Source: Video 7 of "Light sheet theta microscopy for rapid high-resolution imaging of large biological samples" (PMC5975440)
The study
The authors build a light sheet microscope in which two oblique light sheets enter the sample from the same side as the detection objective, instead of at right angles to it. They characterise it and test it on large cleared tissues and on a live animal.

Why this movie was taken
It is the live-animal test. An adult Hydra expressing the calcium sensor GCaMP6s (brighter when calcium rises), used to follow neuronal activity, is filmed unrestrained with a 10×/0.6NA objective. Each volume has 17 z-planes and covers about 1.2 × 1.2 × 0.136 mm. Two maximum intensity projections of the same animal are stacked: "Top Half" of the volume above, "Bottom Half" below. The colours run from dark blue to green-yellow and appear to show signal intensity; no colour key is given. The printed clock runs from 0 to about 3,578 s (about 1 h); the image count implies roughly 2.65 s per volume. Some behaviours are annotated with text. Scale bar 100 µm.

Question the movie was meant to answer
Can this microscope follow cellular calcium signals throughout a freely behaving Hydra, and what do the signals and the body do over time?

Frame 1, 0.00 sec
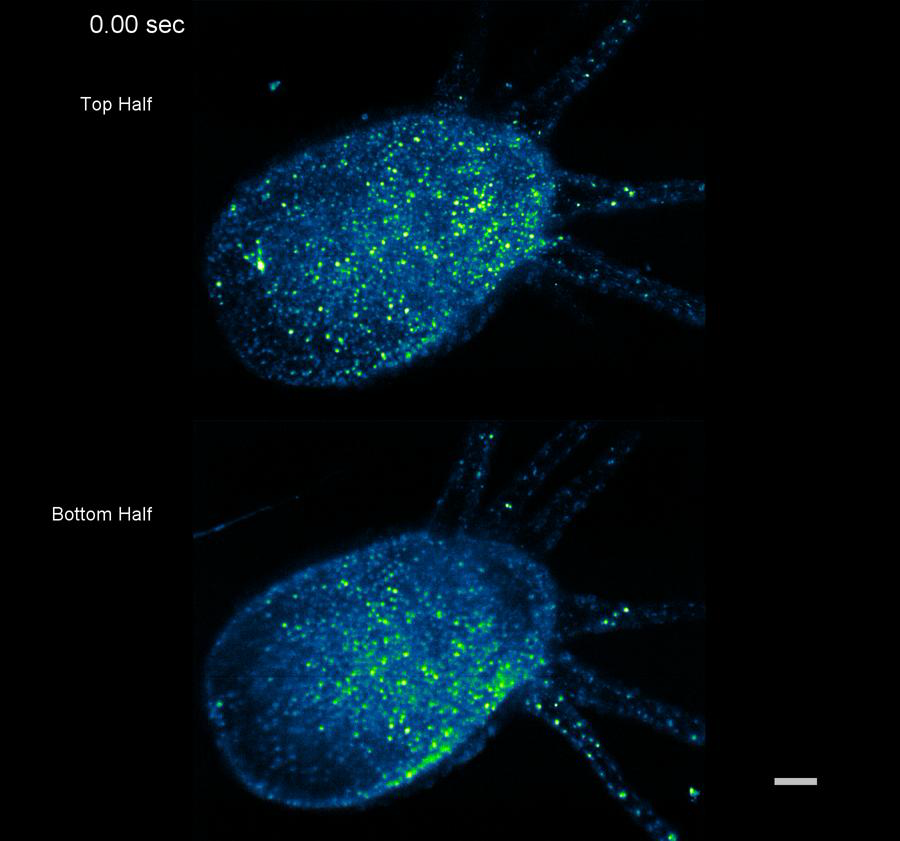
This is an adult Hydra, a tube of two epithelial layers around a gastric cavity, with a mouth and tentacle ring at one end and an adhesive foot at the other. Both layers are muscular: ectodermal cells carry mainly lengthwise fibres that shorten the body, and endodermal cells carry circular fibres that narrow and lengthen it. From other work, diffuse nerve nets with no brain coordinate these movements, and one net fires in synchronous bursts during longitudinal contraction. GCaMP6s should show such firing as cells brightening together, so the recording tests whether calcium signals can be followed while the animal deforms freely.

The animal is now short and stout, an ovoid roughly 0.8 mm long, so the column is probably at least partly contracted, while the tentacles reach outward from the head. Hundreds of cell-sized points dot the column and tentacles, with bright ones densest in the mid-body and toward the head. Near the foot most points are dim, but one small group with short bright processes outshines everything around it in the upper half-volume; it may be neurons caught at the end of a burst. In the lower half-volume, a thin rim around the dim aboral end suggests body wall cut near the cavity.

One frame cannot separate firing from uneven expression, tissue thickness or illumination, nor prove that every point is a neuron; other interstitial-lineage cells may be labelled. Only changes over time will reveal activity.

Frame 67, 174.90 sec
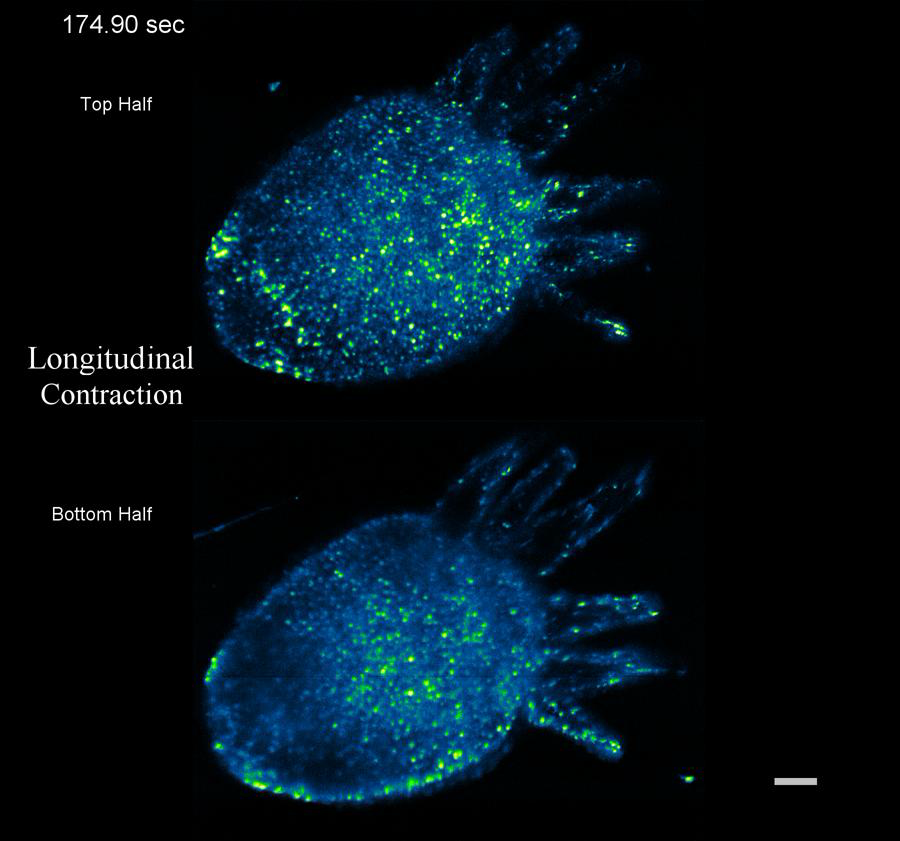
The Hydra first lengthens slowly, then contracts hard along its axis. The bright group near the foot fades within about 16 s of the start, which supports the earlier reading that the movie opened at the end of a contraction. Over roughly the first 140 s the column narrows and stretches until its foot end reaches the edge of the field. Relaxing ectodermal muscle, perhaps with endodermal circular tone, would produce this. The column is still long at 167 s; by 175 s it has shortened and rounded up to about 0.8 mm and the tentacles are stubs, the event annotated as longitudinal contraction.

With it, many cells near the foot brighten together, along with cells in several tentacles. Shortening also crowds cells and moves tissue through the light, but the compressed mid-column shows no matching gain, so a real calcium rise near the foot is likely. In other work, contraction-burst neurons fire synchronously during such shortening; these cells probably belong to that net. The foot cells light within the same volume or two as the first shortening, so the order cannot be told.

Most mid-column cells hold steady during the extension, but a few flash briefly and go dim again: one is brightest near 24, 48 and 127 s, a pattern the authors also plot for selected cells. In other work RP1 neurons fire repeatedly during elongation (PMC8528277), so these few may belong to that net.

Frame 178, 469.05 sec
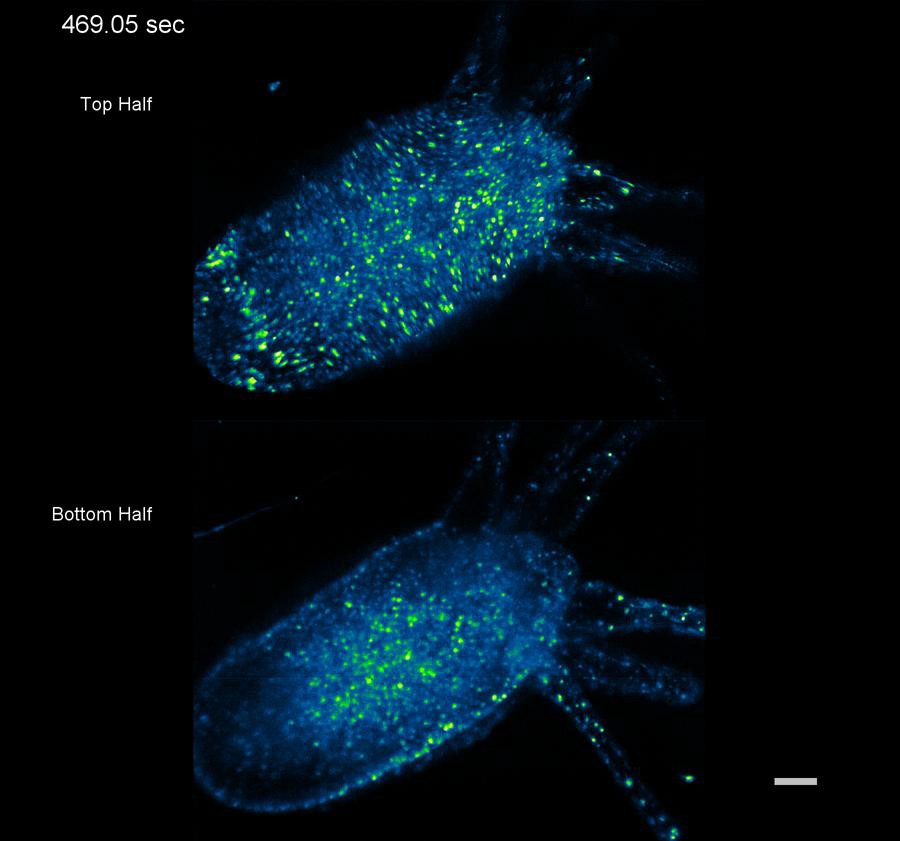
The Hydra repeats its cycle of contraction and relaxation, and the foot cells now look like a synchronously active group. After the first contraction they have gone dark by 223 s, though the column is still round and the tentacles are already re-extending. The body lengthens by 270 s, is balled up again with short tentacles and bright foot cells at 326 s, then lengthens through 421 s with those cells dim. At 469 s they brighten once more while the column is still long.

Brightness therefore follows neither body shape nor crowding, which strengthens the case for calcium bursts in contraction-burst neurons. Cells in the upper half-volume are streaked, while those below stay round and the lower foot rim stays dim. The halves are imaged moments apart, so a new contraction probably began mid-volume. Calcium thus rises at or near movement onset, though which leads remains unresolved.

Many mid-column cells stay bright throughout, so their signal may largely reflect expression or resting calcium.

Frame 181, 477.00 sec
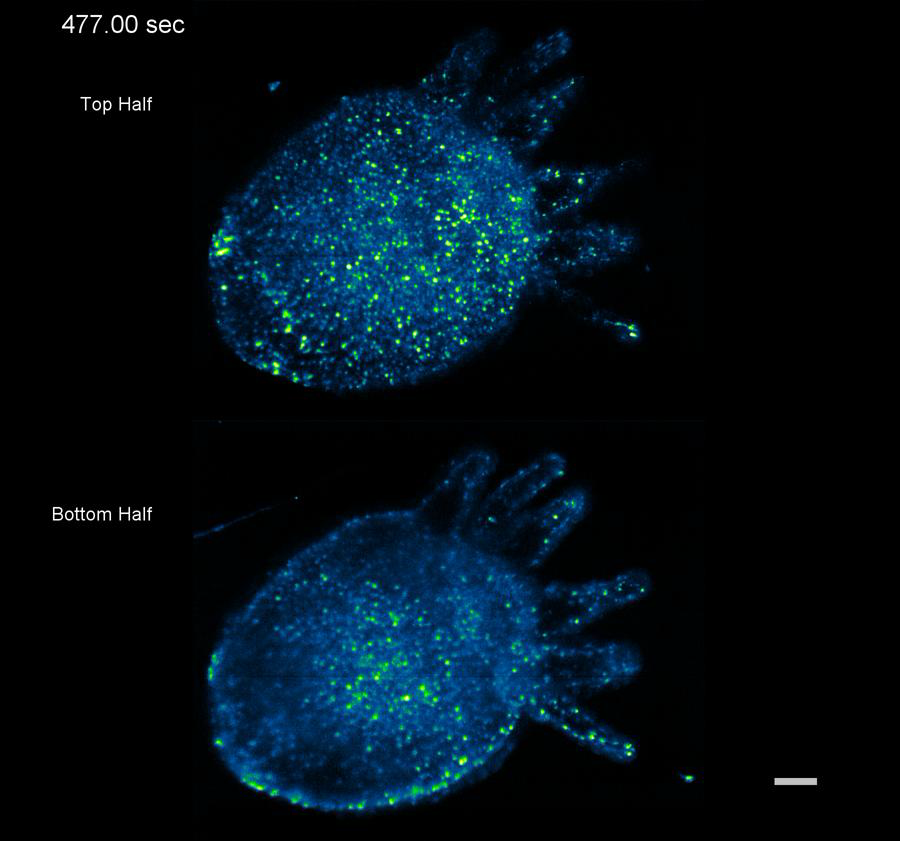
The contraction that was starting at 469 s is now carried through: in 8 s, about three volumes, the column shortens from roughly 0.9 to 0.75 mm and widens, while every visible tentacle pulls in to a short, thick finger. Lengthwise ectodermal fibres probably pull together, and the fluid-filled cavity, keeping most of its volume, pushes the wall outward. Cells in the upper half-volume are round again, so the fast movement has slowed.

Foot-end cells in the lower half, dim at 469 s, now form a bright chain along the aboral rim. This supports the reading that the earlier mismatch came from scan timing, although wall moving into the light could add brightness. Upper foot cells remain lit but are fewer and mostly dimmer. GCaMP6s decays slowly and volumes are seconds apart, so one burst and several spikes would look alike. The mid-column bright cells barely change despite the squeeze, again favouring a local calcium rise over crowding.

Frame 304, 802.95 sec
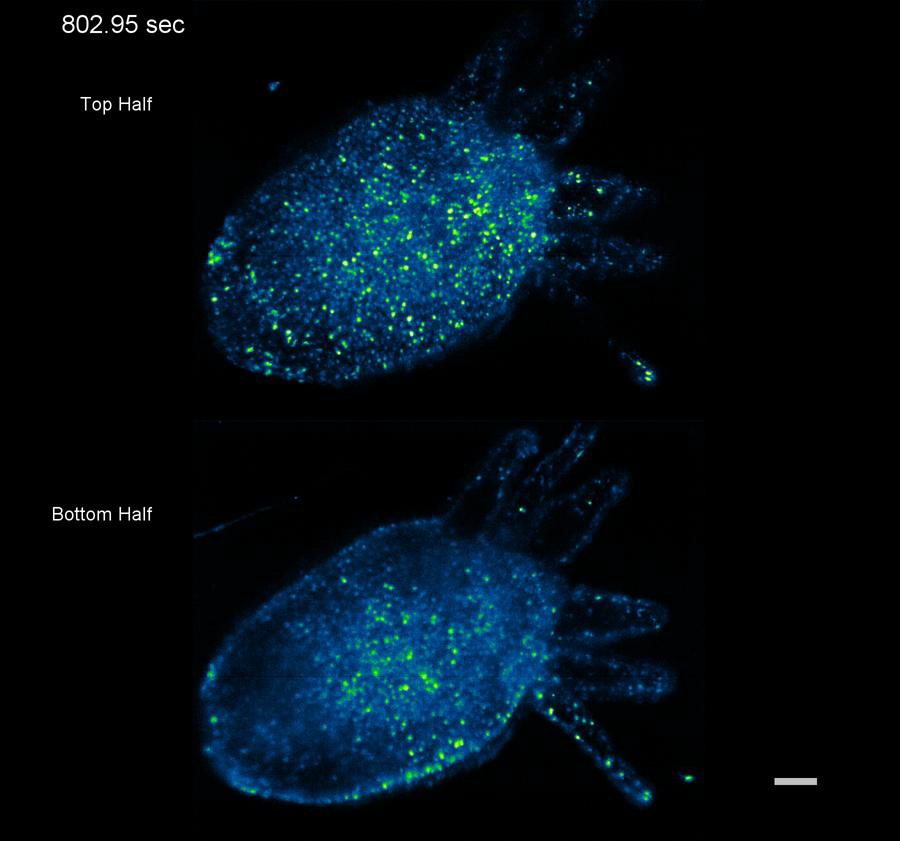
The Hydra keeps cycling between contraction and extension, with the foot cells bright only around contractions. By 533 s they have dimmed while the column is still broad and the tentacles are already re-extending, so calcium again falls before the body fully relaxes. The column is long and narrow at 588 s, nearly spherical with stubby tentacles and bright foot cells at 644 s, then extends again through 747 s with those cells dim. Now they are lit again while the column is still oblong, slightly shorter than before, and the tentacles are drawing in: probably the start of another contraction, as at 469 s.

Bright-foot episodes are thus seen roughly every 150 to 175 s, as expected if a pacemaker drives contraction bursts, though sparse sampling could miss some.

At 533 s the mid-column cells brighten as a band in the lower half while fewer are bright above. Tissue shifting in depth probably explains this better than firing, so steady mid-column brightness is only approximate.

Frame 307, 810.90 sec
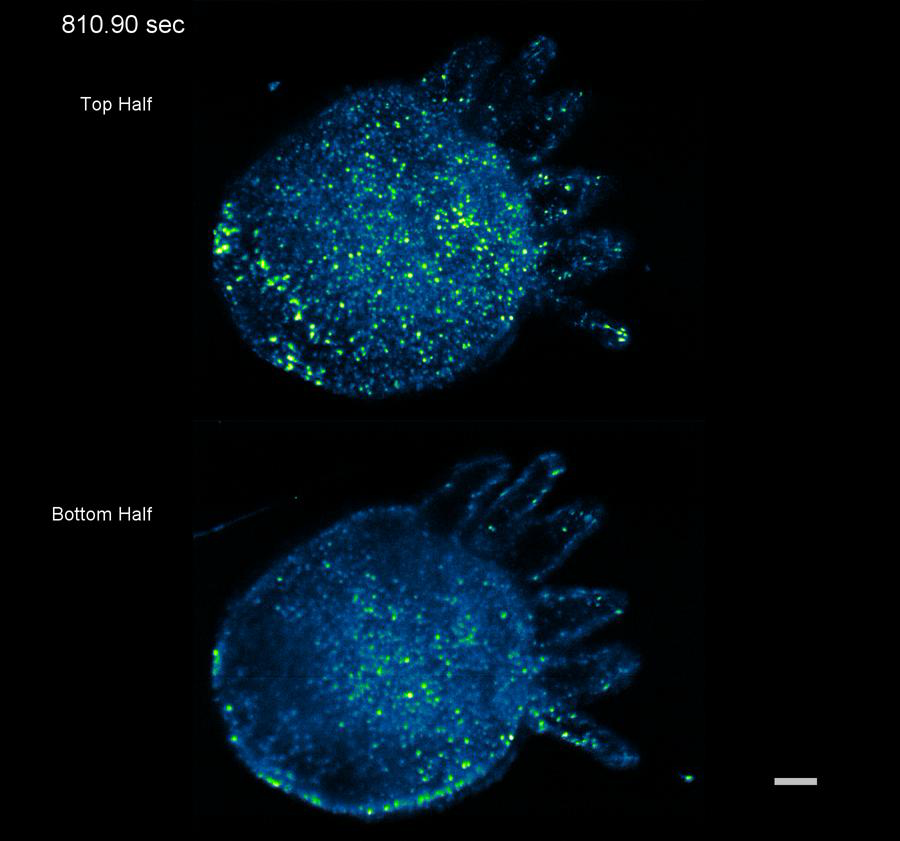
The contraction that seemed to be starting at 803 s is now well under way. In 8 s the column shortens from roughly 0.9 to 0.75 mm and broadens until nearly round, and the tentacles shorten into thicker fingers. This fits lengthwise ectodermal fibres pulling together around a fluid-filled cavity, as at 469–477 s.

The foot cells brighten further as the body shortens: scattered points in the upper half-volume become an arc of brighter clusters across the aboral end, and the lower rim's patches also strengthen. Crowding helps form clusters, but mid-column cells undergo the same squeeze without a general gain, and in the lower half fewer are bright. Calcium is therefore probably still building in contraction-burst neurons through repeated spikes, unlike at 477 s, when upper foot cells had begun to dim.

Because these cells were already lit before most of the shortening, firing probably drives it, but calcium and movement cannot be ordered at onset.

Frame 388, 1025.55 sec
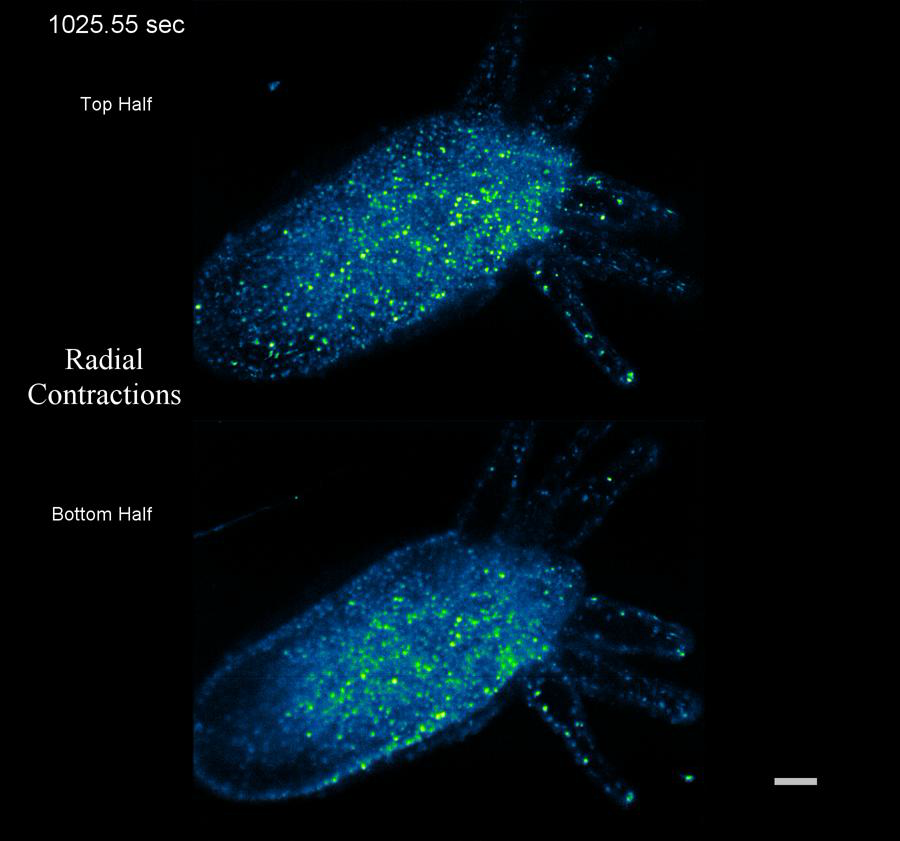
The Hydra relaxes from the contraction and then stays extended. At 851 s the column is still round and most foot cells have already dimmed; by 882 s it is oblong with reaching tentacles, and by 954 s its foot meets the field edge. Calcium again falls before full relaxation, as expected if contraction-burst firing stops and the muscle relaxes later.

No bright-foot contraction appears in these 215 s, so the 150–175 s spacing I suggested is not a fixed rhythm.

The authors now label radial contractions, in which endodermal circular fibres squeeze the column. The column has been narrowing slowly, from about 0.56 to 0.46 mm since 898 s, and within the last 8 s it narrows by another 20–30 µm in both half-volumes while the foot stays dim, which fits a quick circular squeeze. In the same step the whole lower half of the column brightens, cells and tissue glow together and most near the head, by roughly 10–25%; the upper half gains only a few per cent and the tentacles nothing. In other work a separate endodermal net is RP2 (PMC10942621), and its firing could add calcium here. However, cells already bright gain along with the glow around them, so a wall packed together or pushed into the light by the squeeze is at least as likely.

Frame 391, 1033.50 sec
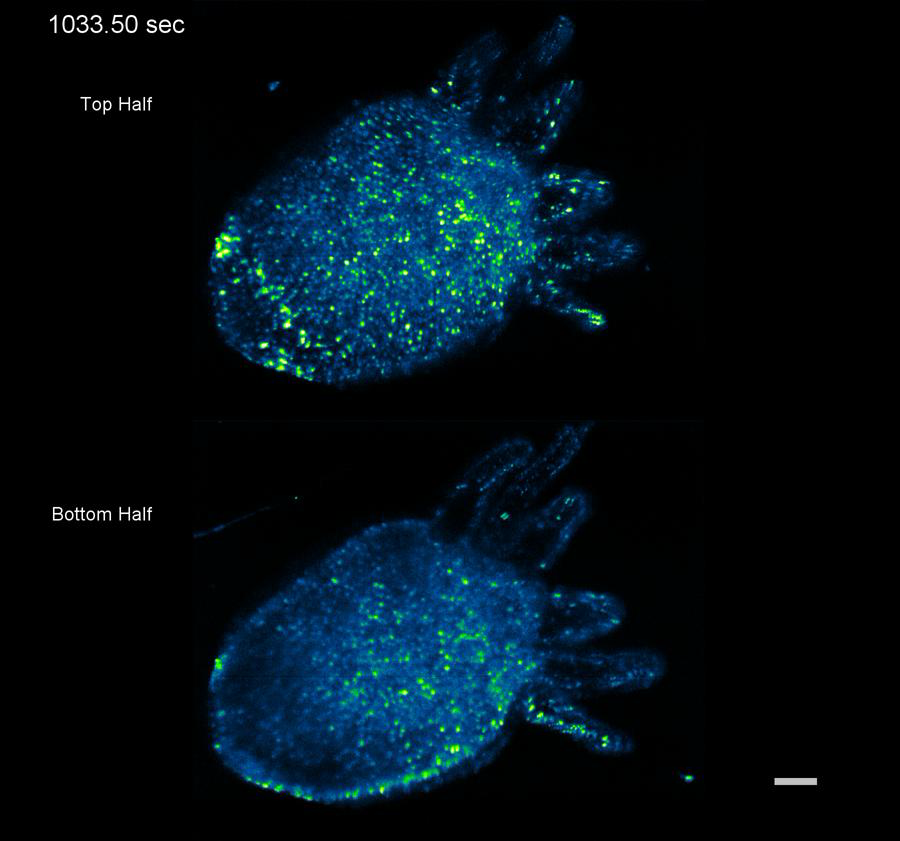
The Hydra breaks its long extended phase with a new longitudinal contraction. In 8 s, about three volumes, the column shortens from roughly 0.95 to 0.8 mm and widens, its foot draws back from the field edge, and the tentacles shorten and thicken. Repeated images of single tentacle cells indicate that the tentacles moved during the scan, so shortening is probably still under way.

Foot cells in the upper half-volume, mostly dim before, now form a bright arc with a dense cluster at the aboral end, and scattered cells light up along the lower rim. This again fits contraction-burst neurons firing and driving ectodermal muscle, about 230 s after the last burst seen starting.

Mid-column cells in the lower half do the opposite, fewer being bright as the column widens. RP2 activity ending with the labelled radial contractions could explain this, but so could stretching or depth shift of the wall, so the earlier brightening remains ambiguous.

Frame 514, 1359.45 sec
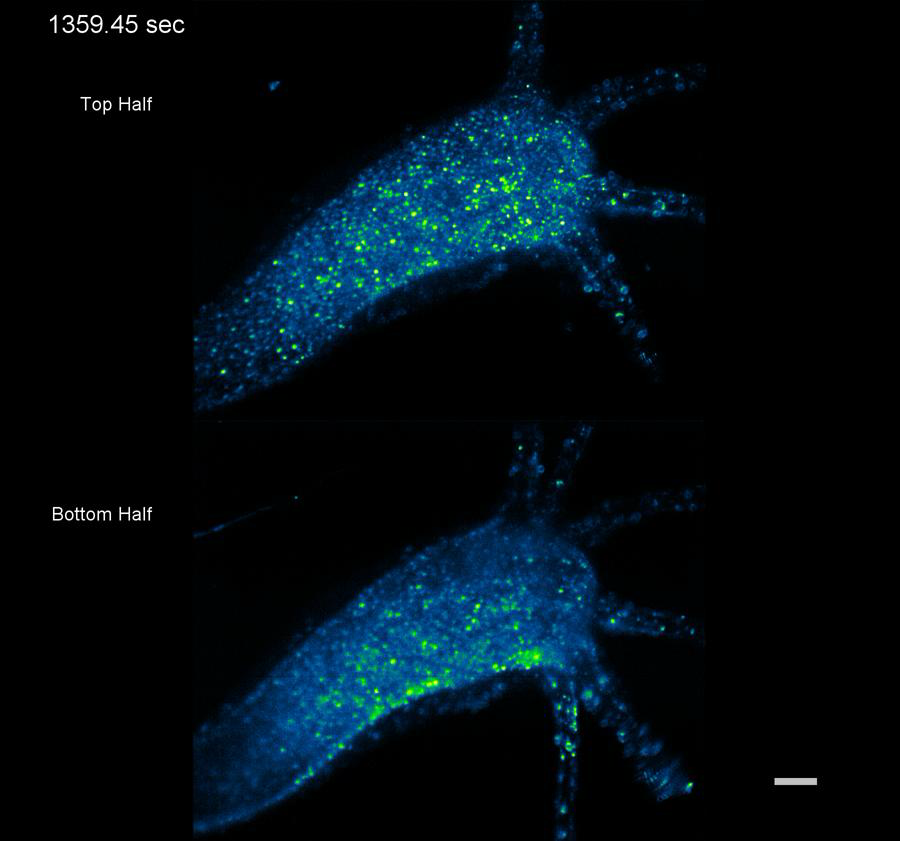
The Hydra relaxes from the 1033 s contraction into its longest extension so far. Foot cells have mostly dimmed by 1089 s while the column is still round, so calcium again falls well before full relaxation. The column then lengthens steadily until its foot leaves the field by 1359 s. That unbroken lengthening makes another full contraction unlikely, so burst spacing is clearly variable.

Between 1304 and 1359 s the head and tentacles shift, the column broadens somewhat near the head and it bends more. Longitudinal muscle probably pulls harder on the concave side. The foot is out of view, so whether contraction-burst neurons are firing cannot be seen. The bright patch beside a tentacle base was present earlier, so it does not mark this bend's onset.

Between 1113 and 1121 s the column narrows by about 30 µm and its lower half brightens as one, cells and tissue glow together, by roughly 12–29%, most near the head. This repeats the change seen at 1026 s, but now the narrow shape and the brightness both persist for minutes. A calcium burst should fade; a squeezed wall lying closer together or deeper in the light would not, so the brightening is probably mechanical or optical rather than RP2 firing. Some tentacle cells now appear as rings, probably nematocytes with dark capsules, so not every labelled cell need be a neuron.

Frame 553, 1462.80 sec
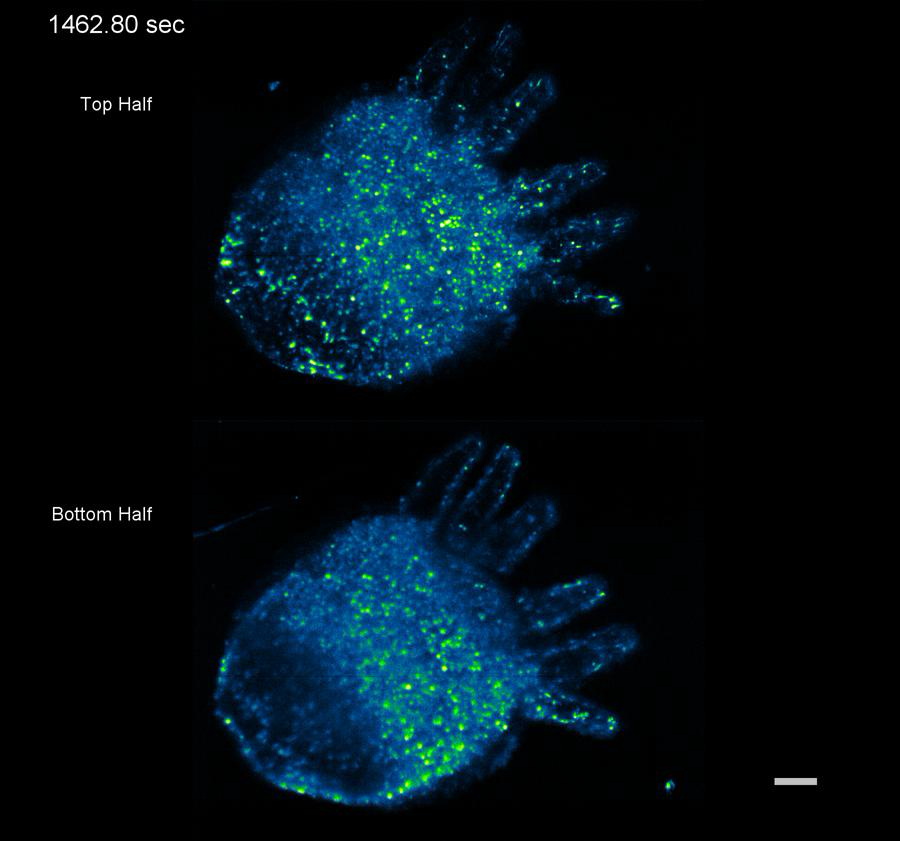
The Hydra contracts twice in quick succession, with only partial relaxation between. From the long extension it is shortening with intensely bright, streaked foot cells by 1367 s and nearly round, with short tentacles, at 1375 s. The foot cells stay bright to about 1383 s, fade through 1391 s and are mostly dim by 1407 s, when the column is oblong again. It then holds at about 1 mm, barely moving between 1431 and 1447 s. At 1455 s foot cells and the lower rim relight while the column is still oblong and the tentacles only starting to shorten; by 1463 s the body is about 0.75 mm and round.

These contractions begin about 88 s apart, the shortest spacing seen, so the contraction-burst pacemaker probably fires irregularly, perhaps modulated by other inputs. Foot calcium is up before most of the second shortening, as expected if firing drives it, but steps of seconds still leave their order at onset open.

Many mid-column cells in the lower half stay bright in both round and oblong states, so most of that signal does not follow the contraction bursts. The patch near the tentacle base also persists after the column straightens, so it does not report bending.

